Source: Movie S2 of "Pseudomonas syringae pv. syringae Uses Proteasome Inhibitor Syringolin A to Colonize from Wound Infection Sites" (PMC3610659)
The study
The authors inoculate leaves of the wild tobacco Nicotiana benthamiana with wild-type bacteria or with a ΔsylC mutant, which cannot make the small-molecule proteasome inhibitor syringolin A. They compare infection by the two strains and film the bacteria in culture and in leaves.

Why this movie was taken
It shows the mutant in culture, before any contact with a plant; a companion movie shows wild type in the same assay. ΔsylC bacteria (strain B728a, as far as the text indicates) carrying GFP (green) were grown in NYG liquid medium and filmed by confocal microscopy in a hanging droplet. Single panel, one colour; the caption says the edge of the droplet is in view. 101 frames cover 200 s, so about 2 s apart; no clock or scale bar is printed. The caption gives the frame as 512×512 µm, but the paper gives the bacteria as 1–2 µm long and the image is 512×512 pixels, so that scale is doubtful.

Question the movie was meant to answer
Do ΔsylC bacteria move in liquid culture, and if so, how, and what share of them?

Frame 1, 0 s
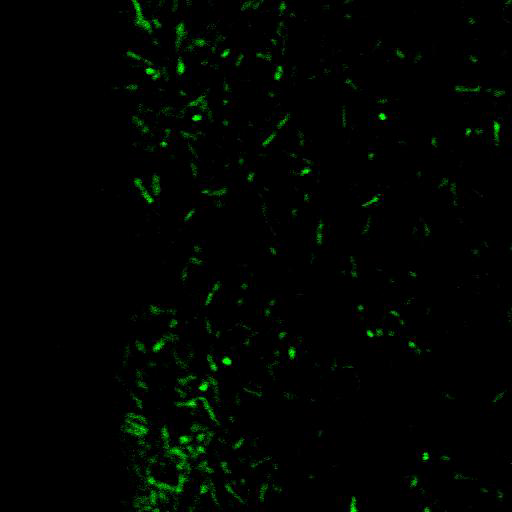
The system is a population of *Pseudomonas syringae* pv. *syringae* ΔsylC cells, each filled with GFP, suspended in nutrient broth. From other work, these rods swim by rotating a few flagella at the cell pole, powered by ion flow across the inner membrane, and chemoreceptors bias their reversals and turns. Syringolin A, which this mutant cannot make, blocks the proteasome of eukaryotic hosts. Its loss therefore need not affect the flagellar motor, and the movie tests whether the mutant swims without any plant present, and in what share of cells.

The cells are dispersed as single rods and short end-to-end pairs, probably dividing, in all orientations, with little sign of one large aggregate. Compact bright spots are probably rods seen end-on, while faint ones lie partly out of the focal plane. Cells are densest in a band beside the nearly empty strip that I take to be the droplet edge, especially at one end of that band. Attraction to oxygen at the air interface could gather them there, but so could drying-driven flow or the droplet's shape.

One frame cannot show swimming: long or smeared profiles could be cell pairs or cells moving during the scan. Active swimmers should take independent, directed paths; Brownian motion would only jiggle cells, and flow would carry neighbours together.

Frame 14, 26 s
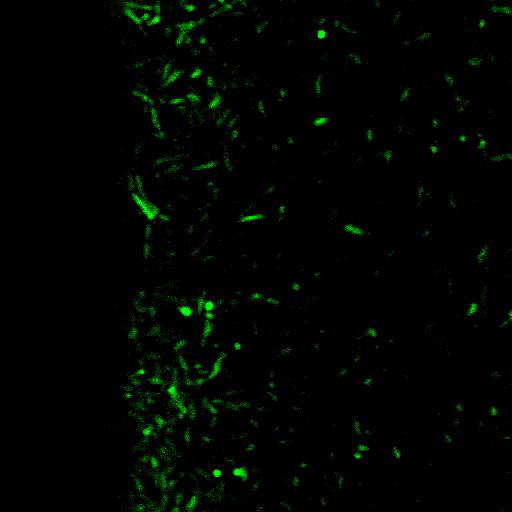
The mutant cells are probably swimming actively, so loss of syringolin A has not disabled the flagellar motor. Within 4 s almost every rod is replaced by others in new positions and orientations. I find no clear single rod that stays put, which suggests that most are motile, although cells also leave the focal plane and cannot be followed one by one. Brownian motion would move such a rod only a body length or two in that time, and simple flow would keep neighbours in formation, which they do not hold.

One cell at 18 s leaves a long, zigzag trace, probably a swimmer whose body wobbles against its rotating flagella while the scan follows it. Many long profiles I called dividing pairs are therefore probably stretched by motion.

One site within the edge band is different. From 2 to 10 s and again at 14 and 16 s, a long straight or V-shaped figure, its longest arm several typical rods long, recurs within a few body lengths. Such repetition suits one long or composite unit that turns or reverses while it is scanned better than repeated chance crossings of swimmers, though neither is excluded.

The edge band persists while its members change, so it is a dynamic accumulation rather than a stuck aggregate. Oxygen attraction or trapping at the boundary could maintain it.

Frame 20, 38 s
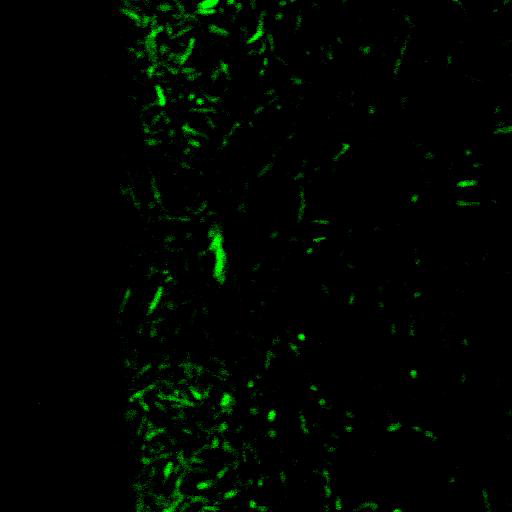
The mutant population keeps swimming, but a few cells may be slow or idle. Between 28 and 30 s most rods again change place and orientation, yet a trio of compact bright cells away from the edge keeps nearly the same positions, with one perhaps still there at 32 s. A bright cell or small clump beside the edge band likewise stays within a few body widths from 32 to 36 s, then is gone. This tempers my earlier remark that no cell stays put: these could be paused swimmers, non-motile cells or cells clinging together, and chance replacement is not excluded.

The broad, elongated body at 38 s, absent 2 s before, is about five typical rods long and nearly twice as wide. A single swimmer stretched by the scan would gain length but not width, so one long cell, a chain or a small clump is more likely.

The edge band redistributes: the end opposite the most crowded one roughly doubles its GFP signal, while the middle fills and thins. Exchanging swimmers could produce such patchiness without attachment, but nothing here separates oxygen-seeking from boundary trapping.

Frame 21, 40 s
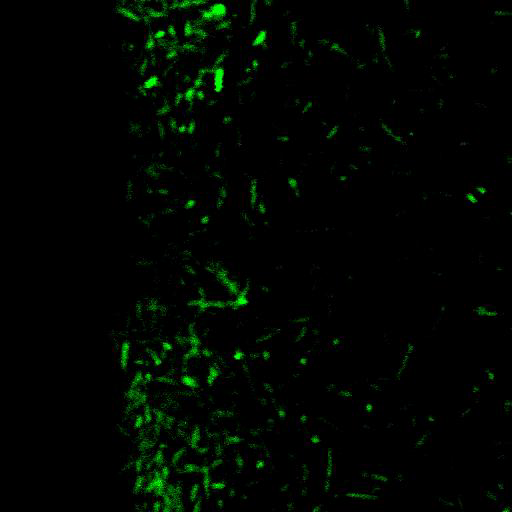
The mutant cells keep swimming. Across this 2 s step nearly all the rods in the open liquid again change place and orientation, with no shared direction that would point to flow.

The broad body at 38 s is no longer there. About two body lengths away, a branched figure of several arms meets at a bright point. This modestly favours a small clump of cells, turning to expose its members, over the single stretched swimmer I also allowed. One swimmer reversing as the scan follows it, or several crossing paths, could draw a similar V. If it is a clump, the cells might be joined at their poles or by sticky surface material, but that is a guess.

Farther from the edge, two bright neighbouring cells remain close to where a pair lay at 38 s but at new angles, so they may be slow or idle cells, or replacements. The edge band stays populated while its members exchange.

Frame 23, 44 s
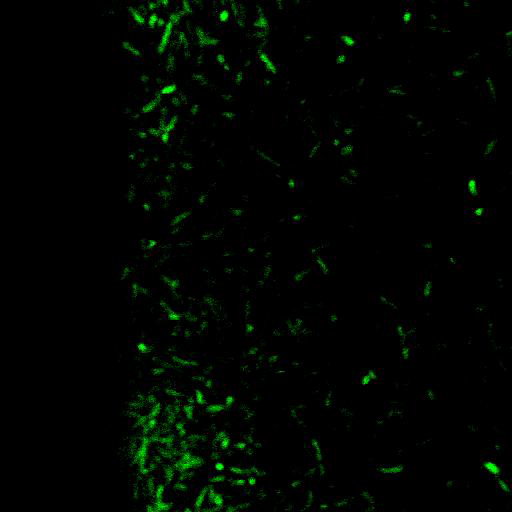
The mutant cells are still swimming: over both 2 s steps almost every rod in the open liquid changes place and orientation, again with no common heading.

The branched figure does not last. At 42 s a bright point with short arms lies a few body lengths away, and by 44 s nothing like it remains there. A loose clump could have turned, come apart or left the focal plane, but so brief a figure also suits swimmers crossing during the scan, so my preference for a clump is weaker.

The two bright neighbours far from the edge, which I called possibly idle, have no bright counterpart at 42 s, only a dim rod, yet a bright pair lies near that site at 44 s. They are therefore more likely replacements, or cells moving through the focal plane, than cells at rest.

The edge band remains crowded at one end and sparser in its middle while its members exchange, as a reservoir of moving cells would, without showing what holds them there.

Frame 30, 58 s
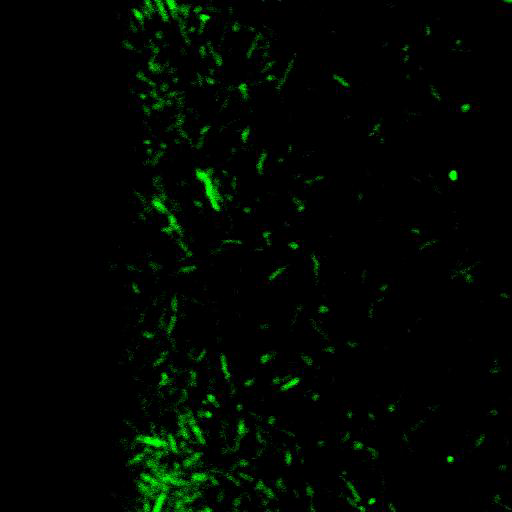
The mutant cells keep swimming: across each step nearly every rod in the open liquid is replaced at a new place and angle, with no common drift. A long, thin trace at 46 s again suits a swimmer drawn out as the scan follows it.

The crowded end of the edge band gathers more cells: its GFP signal rises by about half between 44 and 58 s, while the open liquid stays nearly constant. Net arrival of swimmers along or toward the edge would do this far faster than growth could; what draws or holds them is not shown.

A slow minority looks more likely than I judged at 44 s. Far from the edge, a bright body lies within a few body lengths of the bright pair's site at 46, 48, 52 and 58 s, dim at 54 s and missing at 56 s. Idle cells or a small clump drifting through focus would explain this better than repeated chance replacement.

Within the edge band, a diffuse bright patch at 56 s becomes a thick, elongated body at nearly the same site by 58 s. This is probably a small cluster or long cell turning or entering focus, though crossing swimmers remain possible.

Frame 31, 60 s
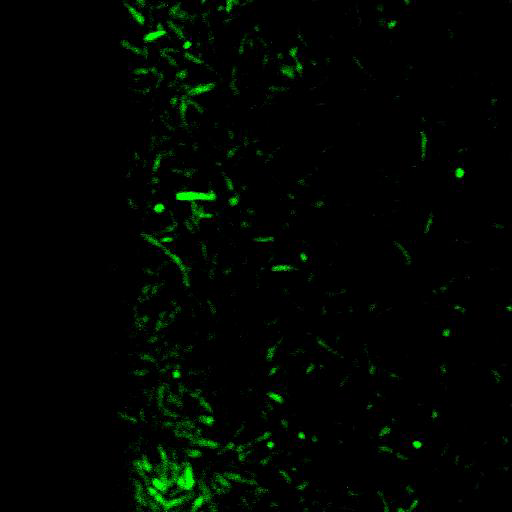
Most mutant cells are still swimming, but a few bright bodies now persist from one frame to the next. The thick body in the edge band at 58 s has a likely counterpart at 60 s, close by, with similar length and brightness but turned by roughly 60°. That favours one joined unit over crossing swimmers. Its straight, smooth outline suits cells held end to end or side by side, or one long undivided cell, better than a loose clump. Flagella could be turning it, though Brownian rotation or local flow could contribute.

Far from the edge, one bright compact body shifts by less than its own length while nearly every rod around it is replaced, which strengthens the case for a slow or idle minority. Stirring by passing swimmers, or Brownian motion alone, could explain so small a step.

At the crowded end of the band the rods take new angles but remain packed, so the accumulation keeps turning over.

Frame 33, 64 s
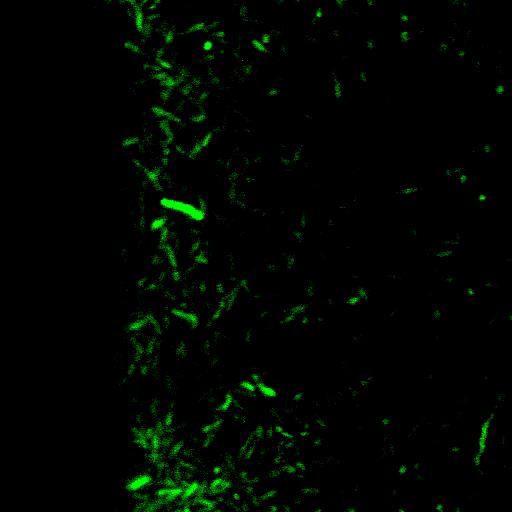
The long body in the edge band now looks like one physical unit that is not swimming effectively. It persists through 60, 62 and 64 s at similar brightness and length, several times that of a typical rod, while most surrounding cells exchange places. It turns only about 20° in 4 s and shifts by roughly a tenth, then half, of its own length. Brownian rotation and local stirring could produce this without flagellar drive.

Its smooth outline, slightly bent at 64 s, suits an undivided filament or an end-to-end chain. In other bacteria such filaments form when growth continues but division fails; saturated GFP signal could hide the septa of a chain.

Beside it, a compact spot at 60 s probably becomes the short rod seen at 62 and 64 s, moving under a body length per step. That fits a slow cell tipping from end-on into the focal plane. The crowded end keeps turning over, so these remain exceptions in a mostly motile mutant population.

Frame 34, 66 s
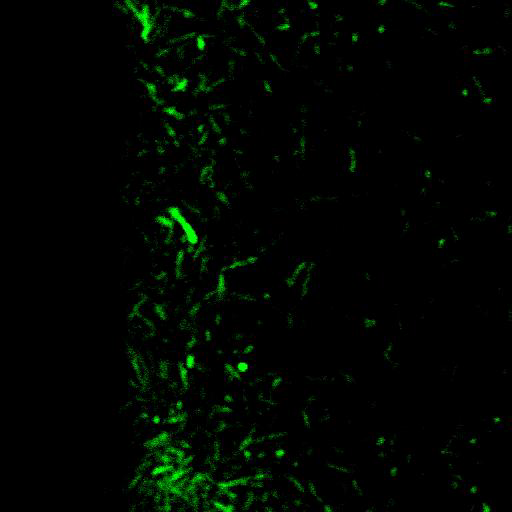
The long body is still one unit moving without clear propulsion of its own, while most mutant cells keep swimming. It turns about 35° in 2 s, faster than the 20° over the previous 4 s, and its centre shifts by about a third of its length, about as much sideways as along its axis. A swimmer with polar flagella should advance mainly lengthwise, so stirring by passing swimmers, with some Brownian motion, modestly fits better, though weak or uncoordinated flagellar drive is possible.

Its middle is now narrower than its ends. That modestly favours joined or dividing cells over the smooth filament I suggested, but a middle slightly out of focus would look the same. The short neighbour probably remains beside it, dimmer and reoriented.

Near the sparser end of the edge band, a round, bright cell shifts by less than a body length and appears as a short rod, probably another slow cell tipping over. A kinked trace in the open middle could be a swimmer turning during the scan, or several cells crossing.

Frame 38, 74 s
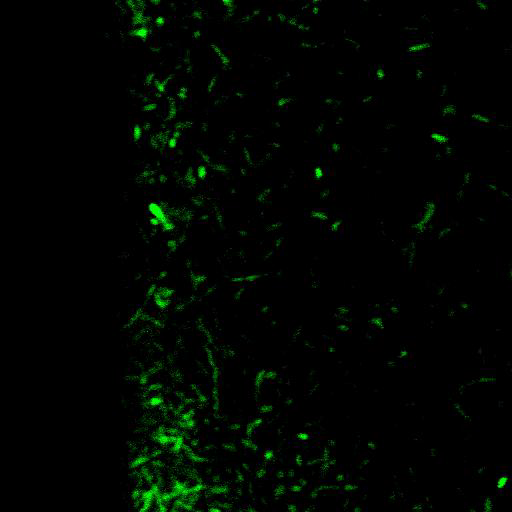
The long body keeps behaving as one unit without clear propulsion, and it now seems to be tilting out of the focal plane. From 66 to 72 s it turns about 25° in one sense and its centre creeps edgeward by less than half its length. By 74 s it looks much shorter, bright at one end and fading at the other. Brownian motion and stirring by neighbours still suffice, though slow flow could add the drift.

At 68 s it is an evenly thick arc, so the narrow middle I noted at 66 s was probably a focus effect and is weak evidence for division. Its changing bend could reflect a flexible filament or chain.

Around it, the mutant cells keep swimming. A long, thin, wavy trace beside the crowded end at 74 s, absent at 72 s, probably records a swimmer wobbling as the scan follows it; a nearby hooked trace suits a cell turning. The edge band's members continue to exchange.

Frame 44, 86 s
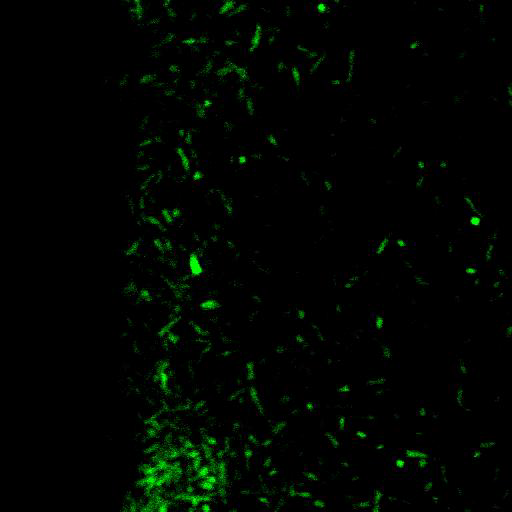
The long body stays in or near focus instead of leaving it, and it begins to travel, so calling it "without clear propulsion" now looks less secure. From 76 to 80 s it stays almost in place while rocking by a few tens of degrees. It lies longer and evenly bright at 82 s, so the shortening at 74 s was a passing tilt. It then moves away from the edge and toward the crowded end by a quarter to a third of its full length per step, and by about four-fifths of that length between 84 and 86 s, if the short, bright body at 86 s is the same one.

That last step runs roughly lengthwise, which would suit intermittent flagellar drive, but local flow or a push from neighbours could also do it. Two lobes at 84 s favour joined cells over a smooth filament, though tilt or a touching neighbour could mimic them.

Most other mutant cells keep swimming: a very long, thin, wavy trace in the open liquid at 78 s is gone by 80 s. The crowded end stays populated as its members exchange.

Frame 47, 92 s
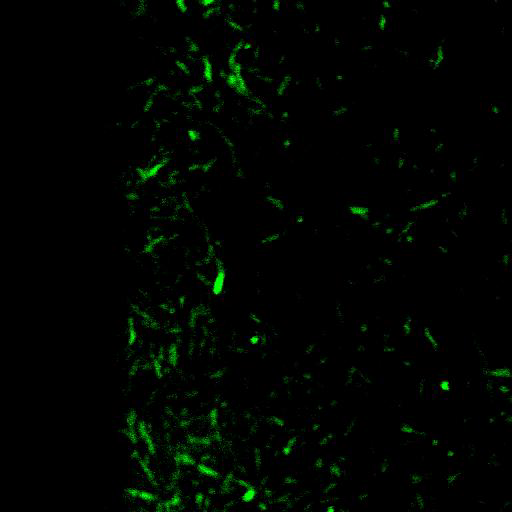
The long body stops travelling and turns almost on the spot, which weakens the case for steady flagellar drive that I raised at 86 s. After one more shift of about two-thirds of its full length by 88 s, it stays within a fraction of its length through 92 s while rotating roughly 90° in one sense. Steady swimming would carry it along its axis. Brownian motion alone would turn a rod this long by only about 10–25° in 2 s, if typical cells here are 1–2 µm long, so two turns of over 40° point to stirring by neighbours, local flow or uncoordinated flagella. At 88 s it is a smooth, slightly bent rod, so the two lobes at 84 s are weak evidence for joined cells.

The crowded end loosens: its GFP signal falls by about half from 86 to 92 s, leaving more separate rods with gaps. Mutant cells there are evidently not locked together, though they may have swum away or moved out of focus.

Elsewhere most cells keep swimming. A very long, bright trace far from the edge at 88 s, gone by 90 s, is probably a fast swimmer stretched by the scan.

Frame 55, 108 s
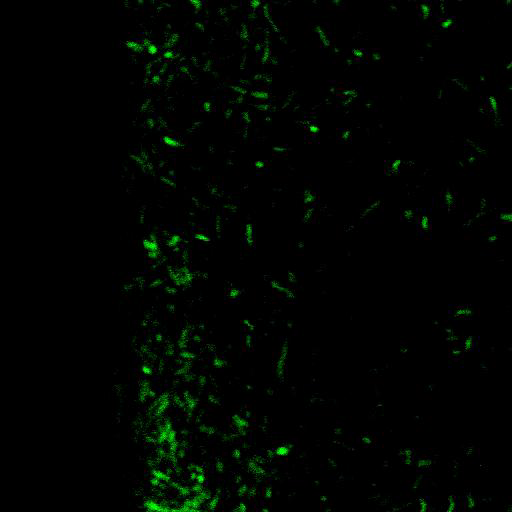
The long body has probably left the focal plane, while the mutant cells around it keep swimming. At 94 s it is more than twice as long as at 92 s and has turned some 25° almost in place, which suits a rigid unit tipping flat. By 98 s it is gone. A thick body with a short neighbour lies about one body length away at 102 s, with a thinner counterpart there at 104 s, possibly the same unit returning or broken, but it too is gone by 106 s.

The slow minority gains support: of three compact bright cells far from the edge, each moves about one and a half body lengths or less between 98 and 100 s, in differing directions, as Brownian motion alone could carry them, and one probably persists at 102 s. Another, near the crowded end, barely shifts from 106 to 108 s. Wavy traces in the open liquid at 98 s vanish by 100 s, as swimmers would.

The crowded end thins further, to about a third of its 86 s signal at 104 and 106 s, and recovers only partly, to about half, by 108 s. A net loss of cells from that part of the focal plane fits this better than a single passing flicker. What holds cells there remains open.

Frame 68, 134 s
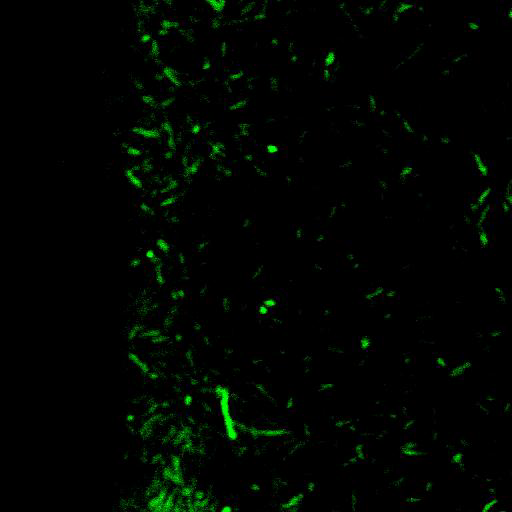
A long, bright body again lies near the crowded end, from 124 s through every frame to 134 s. It may be the unit lost by 106 s returning to focus, but that gap leaves its identity uncertain. Its smooth, nearly straight shape holds throughout, so it is probably one filament or a firmly joined chain. It slides nearly along its axis by roughly six-tenths of its length between 124 and 126 s, then back the other way by most of a body length by 130 s. Between 132 and 134 s it reverses again by roughly half a length while turning about 15–20°.

Repeated lengthwise movement with reversals revives the case for flagellar drive, since Brownian motion would shift a rod this long by only a fraction of its length per step. Flow or stirring could also do this, because a long rod meets least drag along its axis. Short rods touch its side at 126 s and its end at 130 s; a thin, dimmer trace crosses near that end at 134 s. These are probably passing swimmers rather than attached cells.

Most mutant cells elsewhere keep swimming, and the edge band persists as its density shifts, without showing what holds it.

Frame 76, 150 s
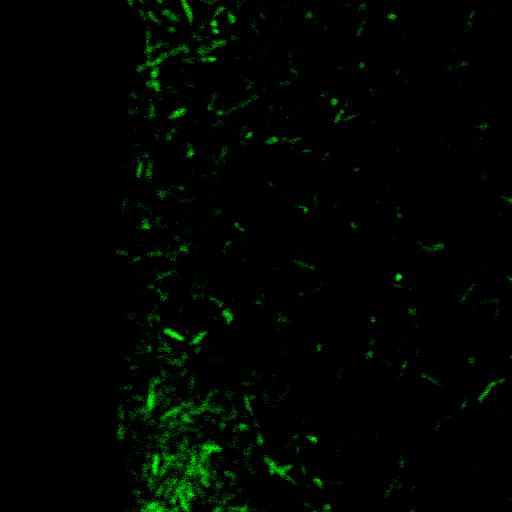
The mutant cells keep swimming, and short rods meet the long body without staying attached. The dim trace near its end at 134 s is gone by 136 s, while the long body itself barely moves, as expected of a passing swimmer. By 140 s the body has slid roughly six-tenths of its length, nearly along its axis and away from the crowded end, and several short rods touch its side. This further lengthwise advance fits weak flagellar drive, but flow or pushing by those swimmers is still possible.

It is missing at 142 s. A thick, shorter body nearby at 144 s, turned by about 55°, could be the same unit tilted, but it too is gone by 148 s.

The crowded end refills: its GFP signal nearly doubles between 140 and 150 s and looks broader and hazier, probably because more cells lie there, including above and below focus. Its earlier loss and this regain argue for a fluctuating, exchanging population rather than steady growth. A branched figure beside it at 150 s, absent at 148 s, could be crossing swimmers or a small clump.

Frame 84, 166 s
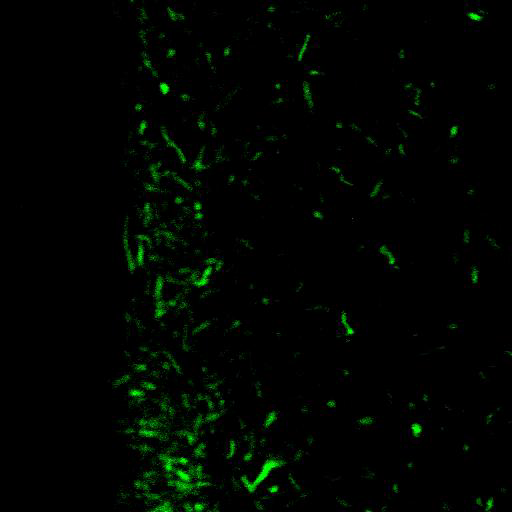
The mutant cells keep swimming, and some now seem to travel along the droplet edge. At 158 and 160 s several rods lie in a loose file there, many nearly parallel to the boundary, and the file has broken up by 164 s. At 166 s a long, faint trace runs along the outermost part of the edge band, where a single swimmer may have been stretched by the scan. Over 152–166 s about half of the outermost elongated cells lie within 30° of the boundary, where chance would give a third and the open liquid shows just that, so the scan direction is not creating the alignment. In other bacteria, swimmers meeting a solid surface are captured hydrodynamically and curve along it (*P. aeruginosa*, PMC5155295), so this modestly favours boundary trapping, although oxygen-seeking could still add to it.

The crowded end loses about a quarter of its GFP signal by 156 s and stays populated with changing rods, supporting a fluctuation rather than growth.

Beside it, compact bright bodies at 152 and 154 s lie near the site of the branched figure at 150 s, and a thick V, absent at 164 s, lies close by at 166 s. A single clump or long unit turning through focus would link these, but the gaps leave crossing swimmers possible.

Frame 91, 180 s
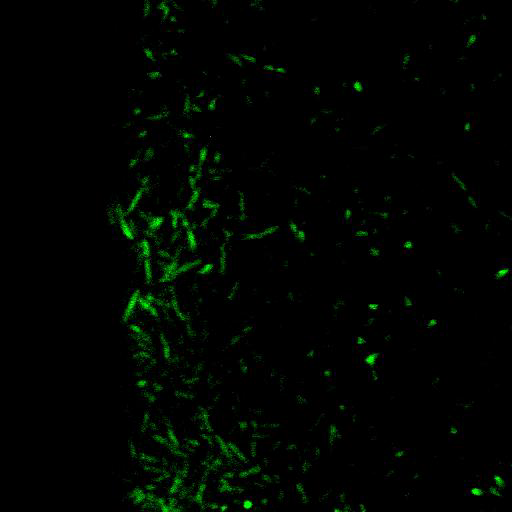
A long body beside the crowded end has probably returned, so I now read the thick V at 166 s as this unit with a rod touching it rather than a chance meeting of swimmers. It shifts most of a body length by 168 s, then stays within about half its length through 176 s while turning roughly 110° overall, with one partial reversal. At 178 s it looks shorter, probably tilting, and by 180 s it is gone. Turning without sustained lengthwise travel argues against steady flagellar drive. The first turn, over 60° in 2 s, is too large for Brownian motion of so long a rod, so stirring, local flow or weak, uncoordinated flagella are likelier; the smaller later turns need no more than Brownian motion.

Most other mutant cells keep swimming, replaced at every step. In the edge band, a round bright cell at 176 s becomes a short rod nearby at 178 s, another likely slow cell tipping over.

By 180 s the band's middle has refilled while the crowded end has lost about a third of its 164 s signal. Outermost rods lie mostly within about 30° of the boundary while those farther in are more mixed, which modestly supports boundary trapping.

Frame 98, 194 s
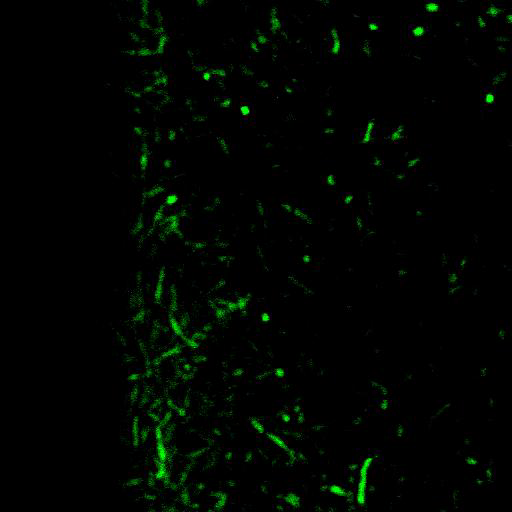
The mutant cells keep swimming to near the end of the movie, nearly every rod being replaced at each step. The edge band redistributes in an ordered way: cells crowd its middle at 182 and 184 s, and over the next 4 s that crowd moves along the boundary by several body lengths toward the formerly crowded end, leaving the middle less than half as bright by 188–190 s. The formerly crowded end meanwhile falls to about half its signal. A local current along the edge could carry cells, or swimmers could leave one stretch and join the next; attachment fits neither.

Alignment with the boundary is variable. Several outer rods lie obliquely at 184 s, yet many again run nearly parallel to the edge at 194 s. Swimmers turning along a surface could do this, but the variability keeps the case for boundary trapping modest, and oxygen-seeking remains possible. A branched figure in the band at 188 s is gone by 190 s, so crossing swimmers are a likely source.

A short, bright body away from the edge at 190 and 192 s is probably the long, slightly bent one at 194 s, tipped flat. Whether it is the earlier unit is uncertain. Two compact bright cells shift only slightly more than a body length or less from 192 to 194 s, again supporting a slow minority.

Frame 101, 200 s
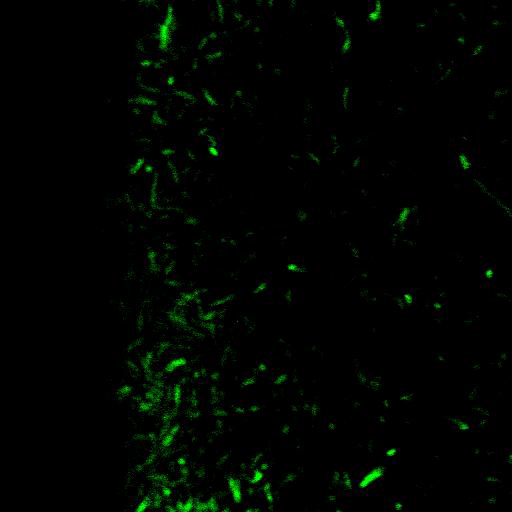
The ΔsylC cells are still swimming at the end: nearly every rod is replaced at each step without a shared heading, and a long, thin trace far from the edge at 200 s, absent at 198 s, is probably a swimmer drawn out by the scan. Most mutant cells are therefore probably motile without syringolin A, with a slow minority. In the open liquid about 5–8% of cells are found again within 1–1.5 body lengths after 2 s beyond what chance gives. Since slow cells also drift or leave focus, this is a rough lower bound rather than an exact share, and only a wild-type movie could show whether that strain differs.

The long body seen at 194 s probably persists. It shifts about its own length mostly sideways by 196 s, then returns by roughly half a length per step, looking shorter and turned by 200 s as if tilting. Sideways travel favours stirring or flow over flagellar drive, and it is too large for Brownian motion of so long a rod, unless a different body has been picked up.

Rods in the edge band form loose files along the boundary at 196 s but lie at mixed angles by 198 and 200 s. Boundary trapping therefore remains only modestly supported, and oxygen-seeking untested.

